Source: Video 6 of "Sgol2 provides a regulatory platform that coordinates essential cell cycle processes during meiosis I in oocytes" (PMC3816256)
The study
The authors take oocytes from Sgol2 knockout mice, inject mRNA for normal or point-mutated Sgol2, and film the first meiotic division to ask what the different parts of Sgol2 do. MCAK is a microtubule-depolymerising kinesin known to interact with Sgol2.

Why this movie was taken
It shows a knockout oocyte given Sgol2 with threonines 521 and 600 changed to alanine. The matching sites in human Sgol2 are reported Aurora B phosphorylation sites. Companion movies show control, knockout, and knockout with other Sgol2 versions. The oocyte was injected at the germinal vesicle (GV) stage. Red is H2B-mCherry (chromosomes); green is GFP-MCAK. Single panel, live confocal, z-projected. The methods give 8 to 16 sections, 1.5 or 2.0 µm apart, every 5 to 10 min for 12 to 14 h in general; the exact interval here is not stated. No clock or scale bar is visible in the two frames seen; many file frames are repeats.

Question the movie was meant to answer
In an oocyte with only this mutant Sgol2, where is MCAK over time, and how do the chromosomes move and arrange themselves?

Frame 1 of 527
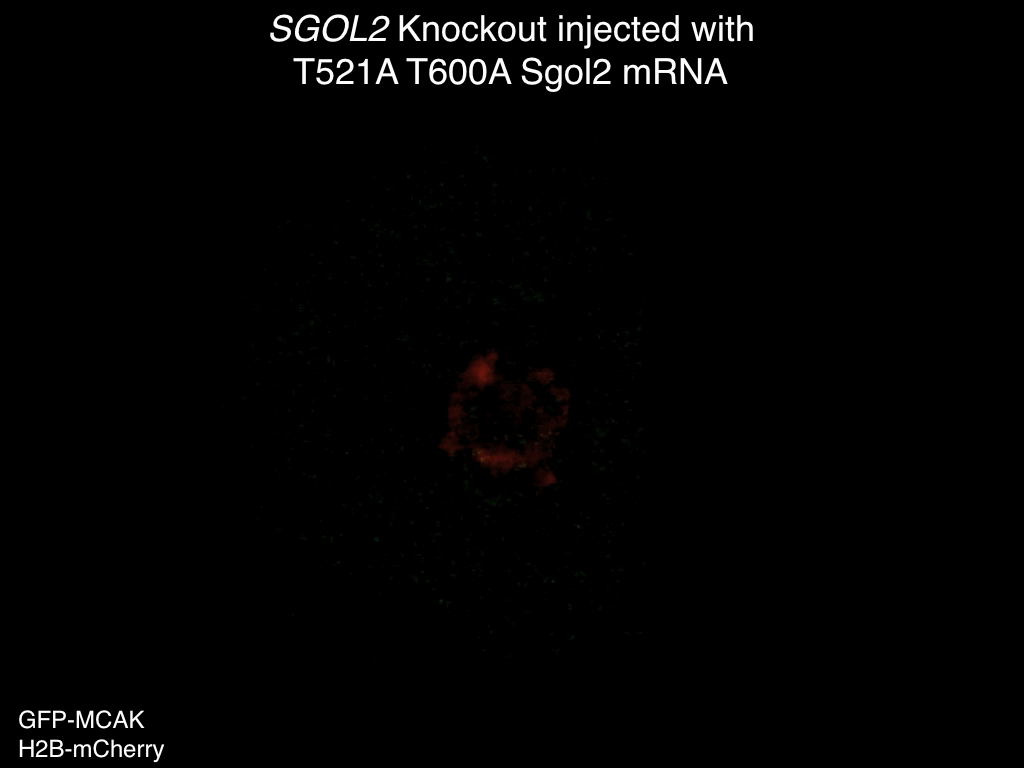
This mouse oocyte is at the start of meiosis I, with its chromatin clumped around a hollow centre and not yet organised on a spindle. H2B-mCherry marks a ragged ring, about a quarter of the cell's width, with denser knots that are probably condensing bivalents (paired homologues joined by crossovers). That fits a late germinal vesicle or a nucleus just breaking down, with chromatin around the nucleolus or nuclear rim; without an envelope marker I can't say which.

Normally, microtubules then build a spindle without centrosomes, and bivalents gather, stretch and align as kinetochores trade wrong attachments for correct ones. Aurora B/C kinases destabilise wrong attachments, and MCAK depolymerises microtubules. Sgol2 at centromeres protects cohesin there by bringing in PP2A, and also binds MCAK. In this cell the only Sgol2 should be the mutant that cannot be phosphorylated at T521 and T600, so the movie tests whether those sites are needed to bring MCAK to centromeres and for normal chromosome movement.

So far, GFP-MCAK is faint and scattered through the cytoplasm, with only a few specks overlapping chromatin. These are close to noise, so they don't establish centromere binding, and weak signal this early may simply reflect low expression or centromeres not yet loaded.

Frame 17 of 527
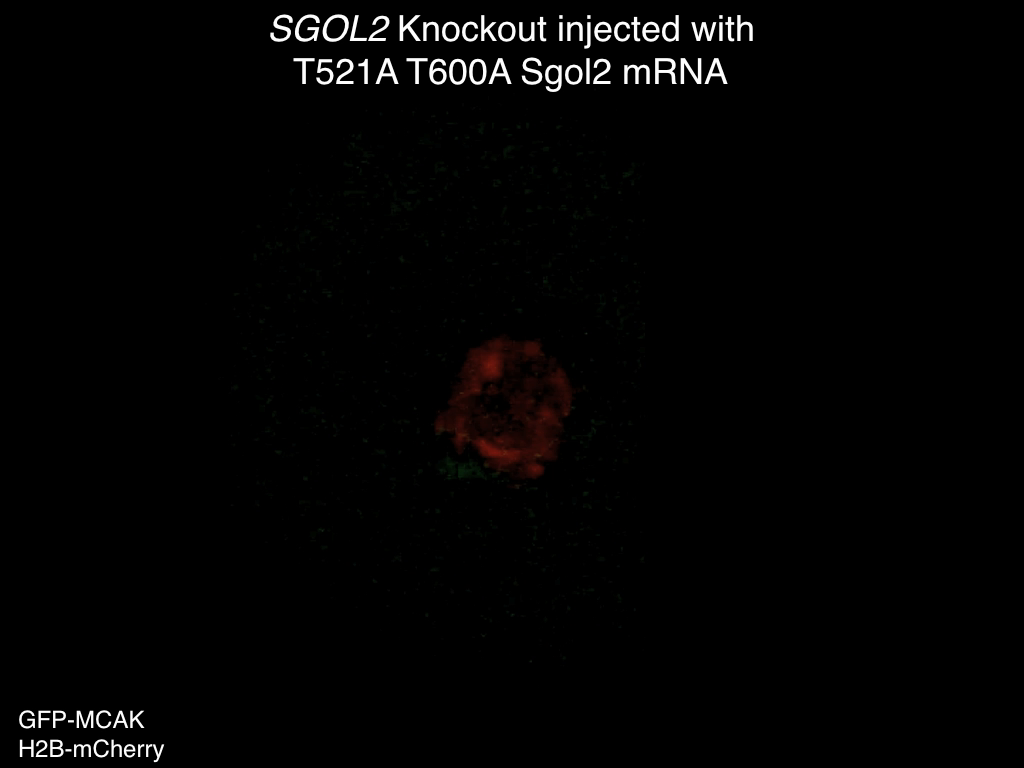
The chromatin still keeps its nuclear arrangement, with no sign yet of a spindle moving the chromosomes. The main knots and the dense arc stay in nearly the same relative places around an overall outline of similar size. H2B-mCherry has filled the gaps between them, turning the broken ring into a more continuous, rounded mass with a smaller dark centre. Newly translated H2B-mCherry loading onto chromatin could cause this, as could bivalents starting to gather; a shift in focus or signal level could also contribute. The rounded shape fits an intact or recently broken-down nucleus, so breakdown remains undated.

GFP-MCAK now forms a faint patch just outside one edge of the chromatin, where only weak specks lay before. In mouse oocytes, microtubule-organising centres cluster near the nucleus around this stage, so MCAK may be collecting on one, but no tubulin marker confirms it. Centromere-like MCAK foci are still absent, which this early doesn't yet count against the mutant.

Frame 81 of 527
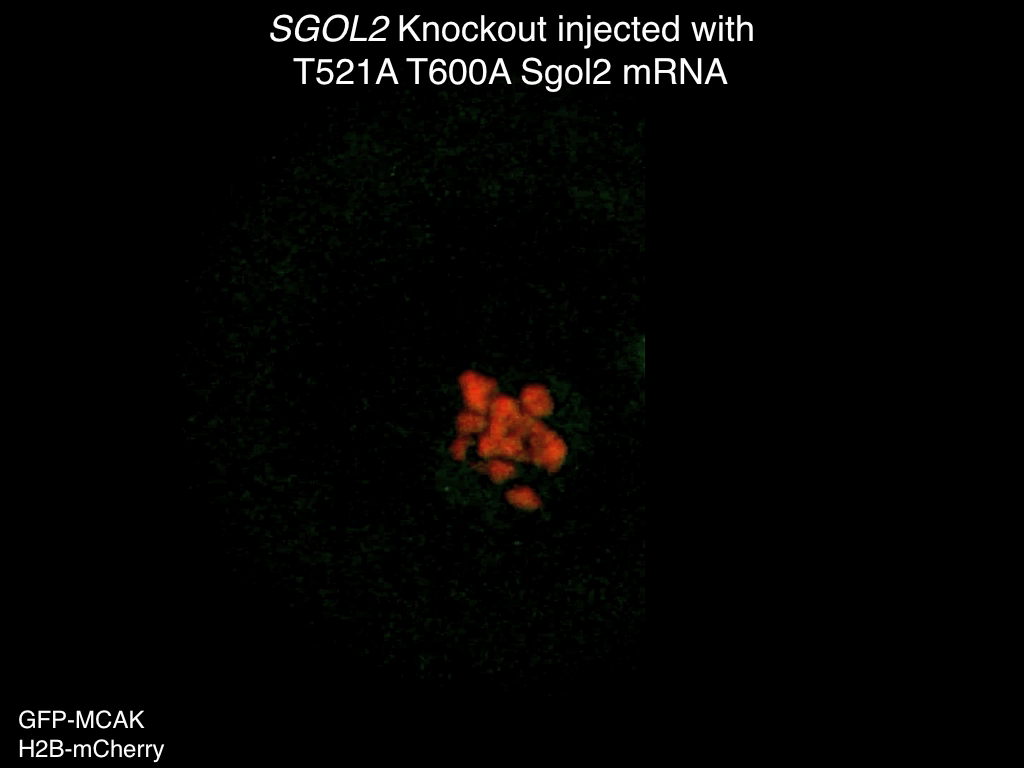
The oocyte has very probably broken down its nuclear envelope and entered prometaphase I. Its chromatin kept the hollow nuclear shape for one more imaging step after the last note, then collapsed within the next into a compact mass with a few outlying pieces. This suggests the envelope was still intact at frame 17. The mass stayed tight for several steps, then loosened into thick, separate lumps, probably condensed bivalents singly or in groups, with one now lying apart. In mouse oocytes, growing microtubules around the chromosomes normally push them outward and then into a belt, so microtubule forces probably drive this opening; the bivalents are not yet aligned.

GFP-MCAK collects in faint, diffuse zones beside the chromatin, first on one side and then on a second, perhaps on microtubule-organising centres or the forming spindle. A brighter MCAK patch also lies well away from the chromosomes, cut off by the edge of the imaged field; it could be a distant organising centre or lie outside this oocyte. No distinct paired foci mark centromeres, although the bivalents are now separate enough to look for them. In the companion knockout oocyte given normal Sgol2, such foci are plain about five imaging steps after the same collapse, and six have passed here. That is compatible with failed recruitment by the mutant Sgol2, but at this early stage does not prove it.

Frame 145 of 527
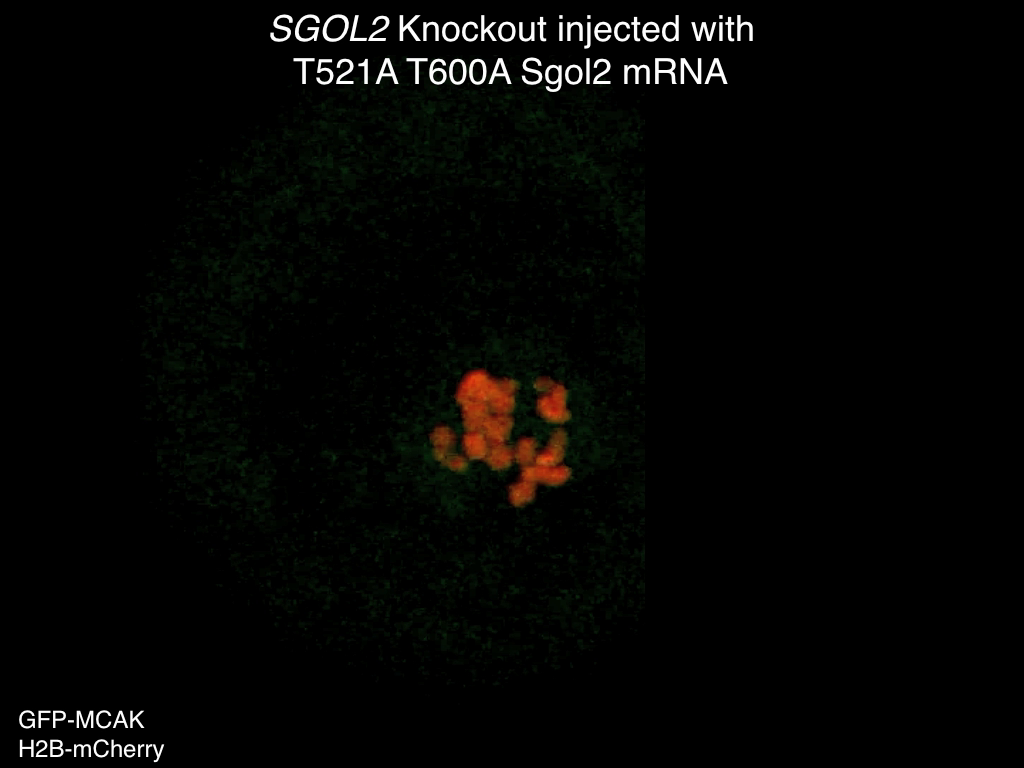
The bivalents are still in prometaphase: they keep being pulled and pushed about, but have not settled into a plate. The cluster loosened into short chains and separate lumps, one of them straying to one side. Midway they lay roughly as a band between the two MCAK-rich zones, as if across a young spindle, but they then spread around a central gap. By now they form a large clump plus smaller groups. Such regrouping, with the whole set staying in the same part of the cell, suggests local microtubule forces and changing kinetochore attachments rather than spindle migration. Control oocytes also pass through a long unaligned phase, so this is not yet a defect.

GFP-MCAK remains a weak haze flanking and surrounding the chromosomes, probably in the spindle region, while the cytoplasmic signal has risen slightly, perhaps from continued translation. Clear centromere foci are still missing even on well-separated bivalents, which makes poor recruitment by the mutant Sgol2 somewhat more likely, though low signal could still hide weak binding.

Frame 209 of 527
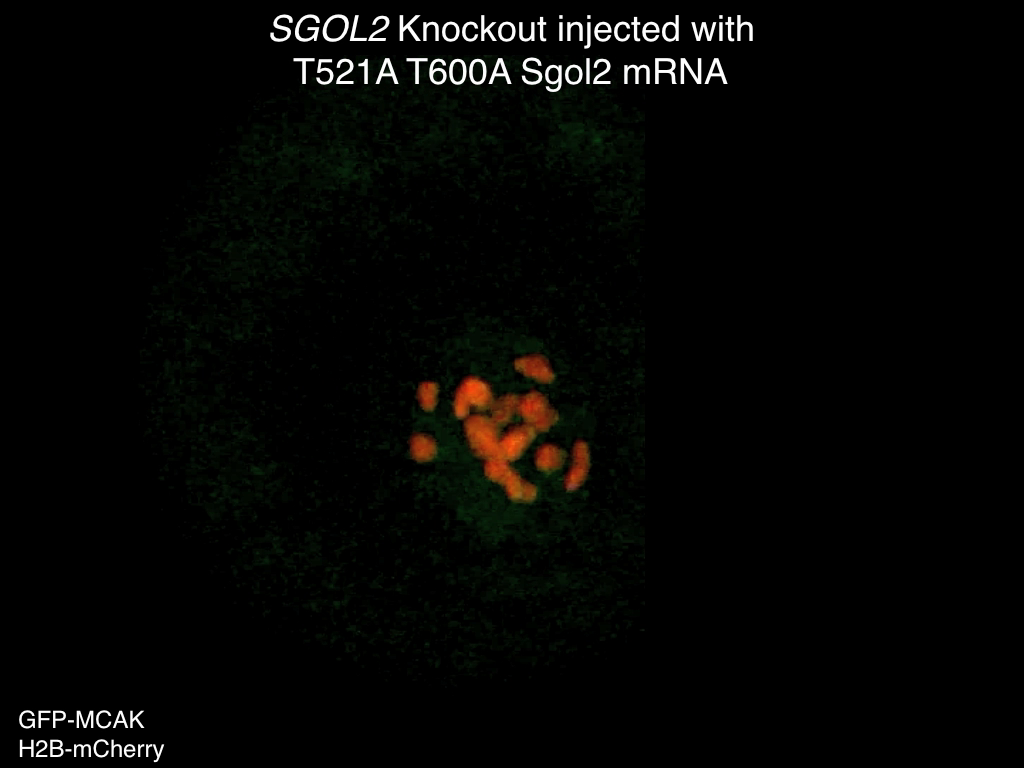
The bivalents have come apart further but still have no metaphase plate, so this oocyte remains in prometaphase I. The large clump first split into smaller groups that spread around the edge of a rounded zone, leaving a few bivalents in the middle. Late in the interval several regrouped into a central oblique cluster, while others stayed at the periphery. Outward pushing by a growing spindle, as in the normal prometaphase belt, could explain the spreading, and the regrouping may be early congression or just overlap in projection. One peripheral bivalent is elongated, perhaps under tension from both poles or simply seen side-on.

GFP-MCAK haze now fills much of this zone and is slightly denser on two opposite sides of the chromosomes, which fits a spindle becoming bipolar, though without tubulin this is inferred. Even isolated bivalents carry no clear MCAK foci, and low signal is now an unlikely reason. The haze is about as bright as in the companion knockout oocyte given normal Sgol2, yet that oocyte's centromeres are more than twice as bright as anything on these chromosomes, whereas the knockout without added Sgol2 looks like this one. Centromere recruitment therefore seems to fail with the mutant, provided the protein was made. Slow alignment is not established, since the wild-type control is also scattered for a long time.

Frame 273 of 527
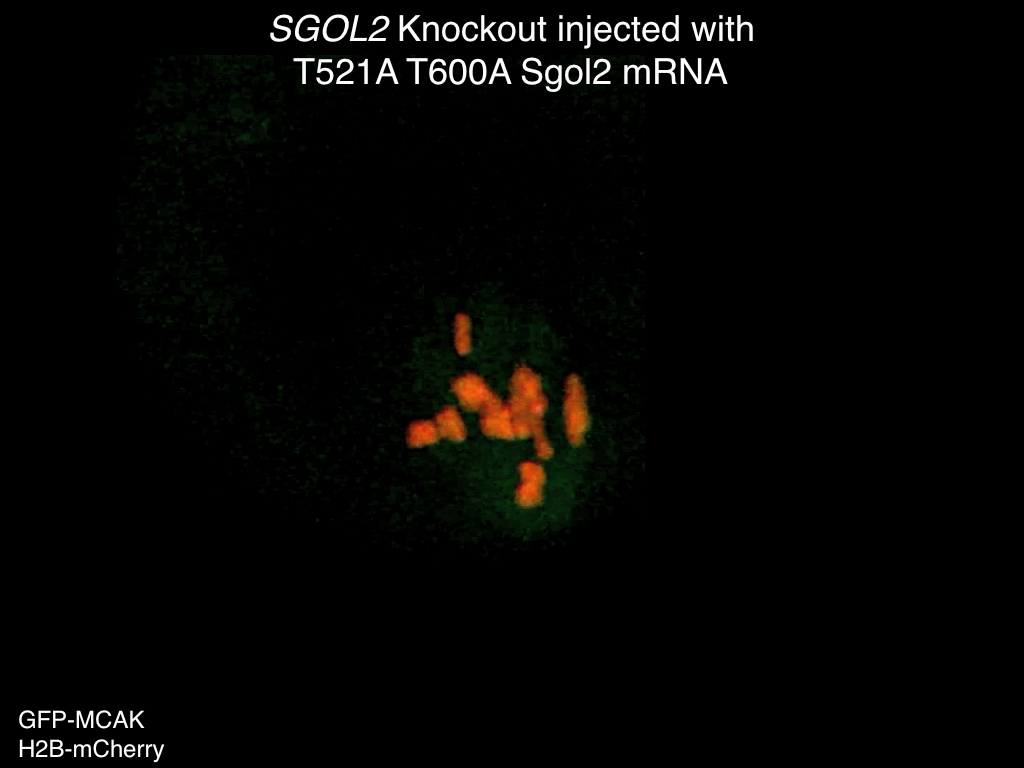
The bivalents are now coming under pole-to-pole tension and gathering into a rough band, yet some remain far from it, so the oocyte is in late prometaphase I without a complete plate. First the scattered groups rearranged, then several bivalents lengthened roughly along the line between the two MCAK-rich zones. That is more consistent with pulling from opposite poles than with a side-on view alone. One bivalent moved progressively toward the denser MCAK zone, while another became separated on the opposite side. These stragglers may have both kinetochores attached toward one pole, an error Aurora B/C and MCAK would normally help correct, but they could still congress.

The chromosomes now lie closer to the oocyte's visible edge, so the spindle may be relocating, although cell movement or a changed optical plane could also explain this.

GFP-MCAK still forms spindle-like haze, without distinct paired foci even on isolated, stretched bivalents. This continues to favour weak centromere recruitment, while bulk MCAK can evidently still gather in the spindle region.

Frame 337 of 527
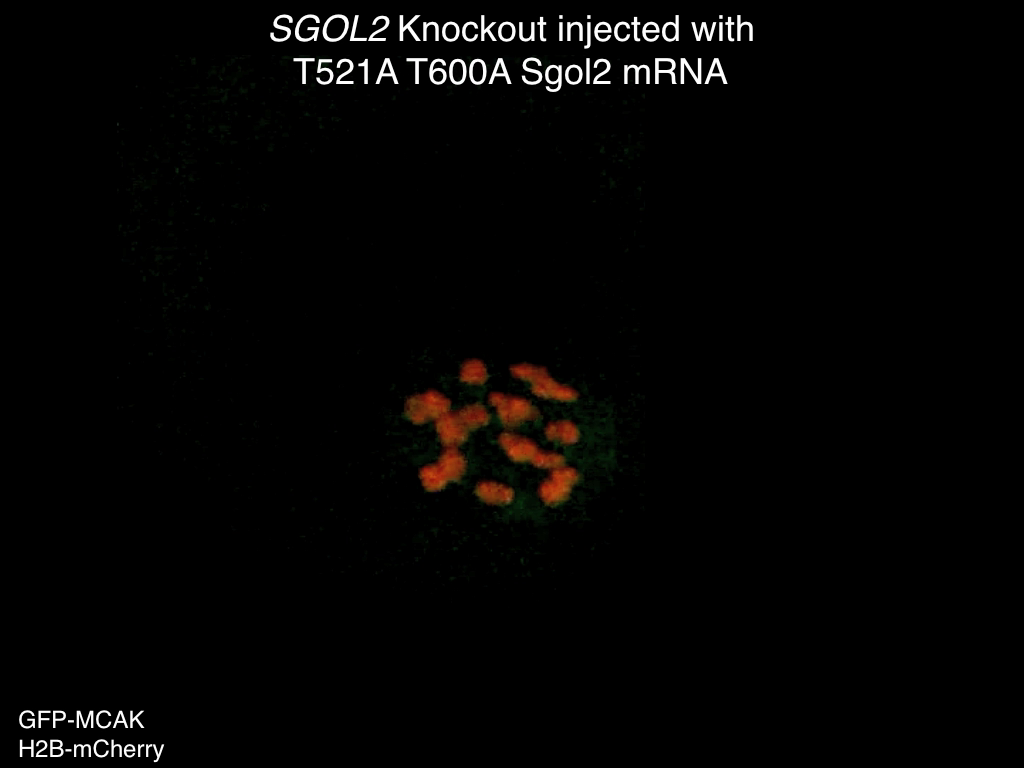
The bivalents have lost the rough band they were forming, so the oocyte remains in prometaphase I or has turned its spindle. The bivalent near the denser MCAK zone rejoined the group early. The opposite straggler stayed out longer, looked shorter and rounder, and was back near the others by the end, so neither was permanently stuck. Meanwhile the cluster opened into a rounded field of separate bivalents, with no split into two sets to suggest anaphase.

The stretched bivalents and the denser MCAK zone swung round in the same sense, which suggests the whole spindle rotated. A plate tilted toward the viewer would also look scattered and its bivalents rounder, so true loss of alignment is only one reading; several bivalents still look elongated, arguing against a fully pole-on view.

GFP-MCAK haze weakened, as did H2B-mCherry slightly, so bleaching or greater depth may contribute to the loss. Well-separated bivalents still lack distinct MCAK foci, but the fainter signal makes this late absence weaker evidence.

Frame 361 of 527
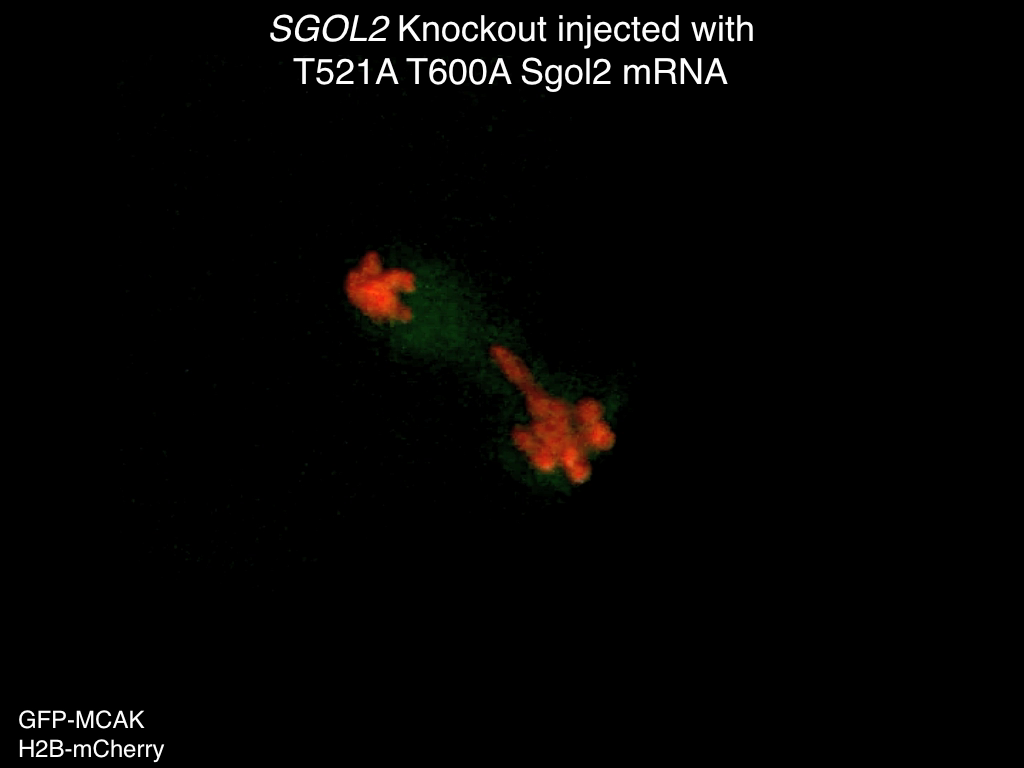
The oocyte has entered anaphase I without first showing a tight metaphase plate. The bivalents stretched along one axis while still scattered along it, spread nearly twice as widely along the axis as across it, and by the next imaging step had parted into two sets that moved well apart and compacted. Because that axis lies largely in view, true poor alignment now seems likelier than the tilted-plate reading, although the stretching itself may be early anaphase. Separation implies that APC/C activated separase, which normally cleaves Rec8 cohesin on chromosome arms and releases homologues.

Several chromosomes trailed behind. One still extends from the larger set toward the other, suggesting attachment to both poles or incompletely resolved arms. Missing centromeric MCAK is not enough to explain this: the companion knockout also lacks foci but formed a band before dividing, and mouse spermatocytes without Sgol2 or centromeric MCAK align their bivalents (PMC2652116). Ordinary lag or a harsher course in this one oocyte remain possible. The sets look unequal, but projection prevents a chromosome count, and possible loss of sister cohesion cannot be judged.

GFP-MCAK haze fills the space between the sets, strongest beside the smaller one, probably on the anaphase spindle. Centromere foci remain absent, but the oocyte rescued with normal Sgol2 also loses its foci at anaphase, so this stage no longer tests the mutant.

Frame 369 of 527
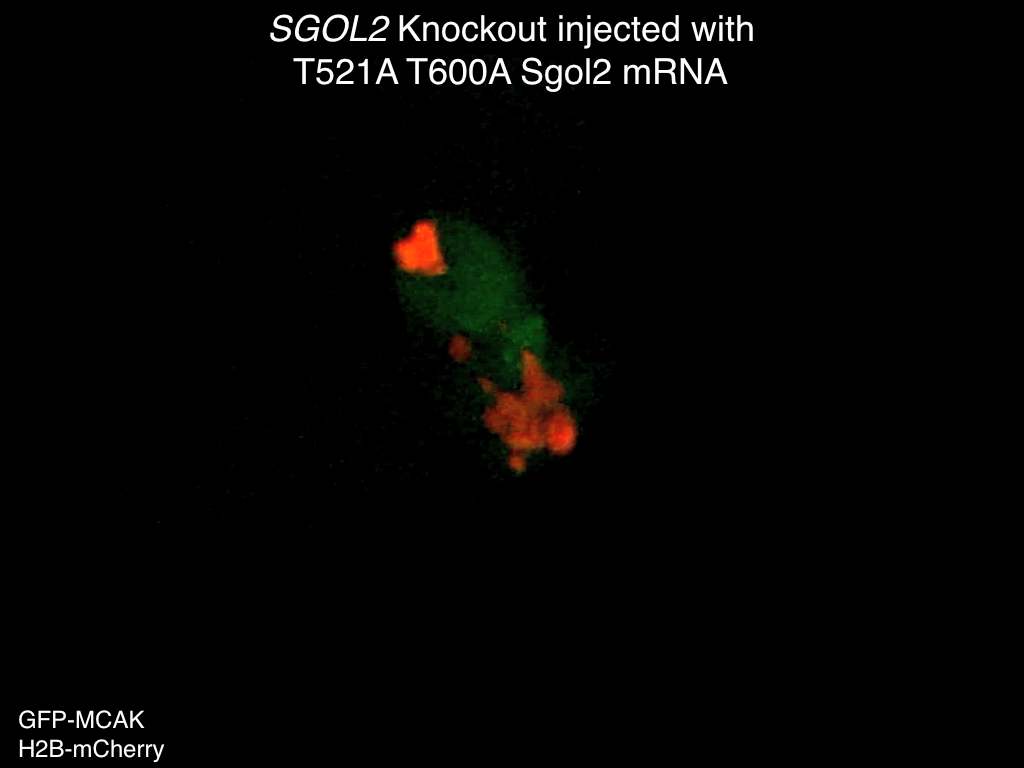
The oocyte has progressed to late anaphase or early telophase I, but its chromosomes are not being cleared evenly from between the poles. The smaller set has contracted into a dense mass, whereas the larger one remains loose, with two spikes pointing back toward its partner. The long trailing chromosome seems to have been drawn in, leaving a shorter projection, which favours delayed release or pulling over a permanently unresolved link. A rounded piece of chromatin now lies apart between the sets, probably a lagging chromosome, though which set it came from is unclear.

The division axis has turned. The sets also look closer together, which could reflect tilt rather than a real return.

GFP-MCAK now fills an oval zone beside the compact set, with a denser patch toward the larger set. The companion control, knockout and rescued oocytes show the same half-spindle haze with a brighter midzone just after anaphase, so spindle microtubules are the likelier reading than a forming polar body. Centromere foci are absent, as they also are in the rescued oocyte at this stage, so their absence here says little about the mutant.

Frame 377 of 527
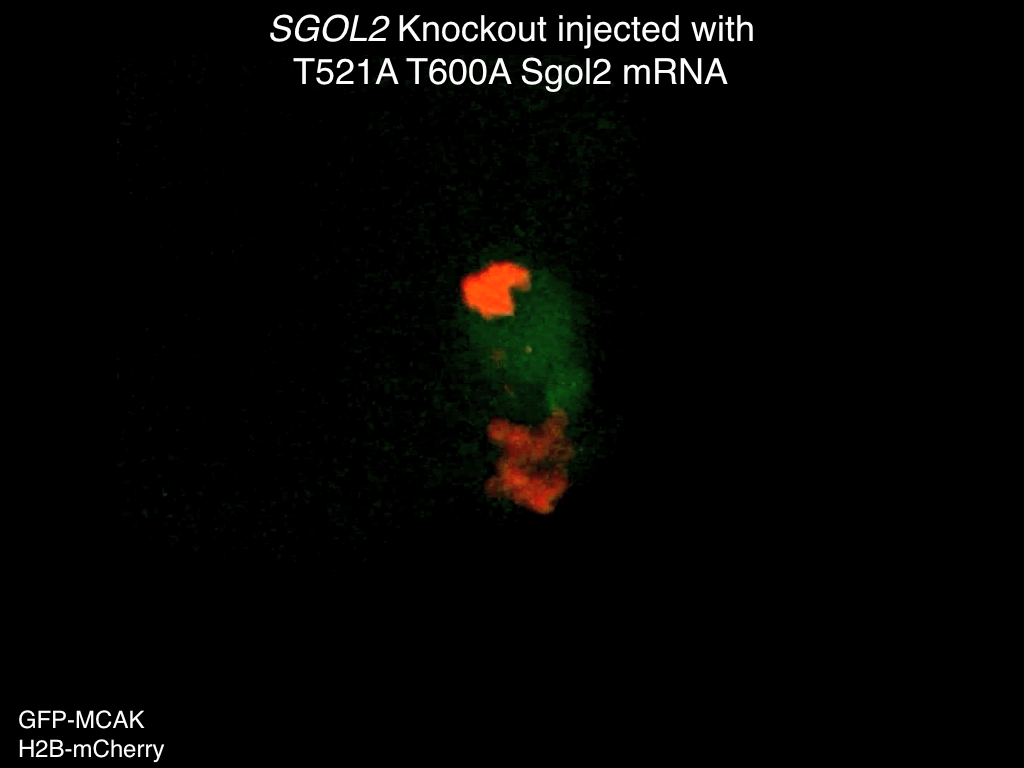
The oocyte is still in late anaphase or early telophase I, and its trailing chromosomes are being drawn in or left behind. The larger set has gathered into a lumpier block, and its two sharp spikes are now blunt arms, which suggests that pulling on those chromosomes has eased or that they have reached their mates. The rounded laggard has faded to a dim smudge or left the imaged depth. Between the sets lie small specks, the brightest of which carries GFP-MCAK well above the surrounding haze as well as H2B-mCherry. It may be a chromatin fragment with MCAK on it, or a dense bit of midzone material. The smaller set stays dense but has become hooked around the MCAK zone.

The division axis keeps turning and the sets have not moved farther apart, so elongation has probably stalled, although tilt could shorten the apparent distance.

GFP-MCAK still fills the space beside the compact set, with its denser patch now touching one arm of the larger set, which fits persistent spindle microtubules. Neither set shows centromere-like MCAK foci, although in such packed chromatin they would be hard to resolve, and none are expected at this stage even with normal Sgol2.

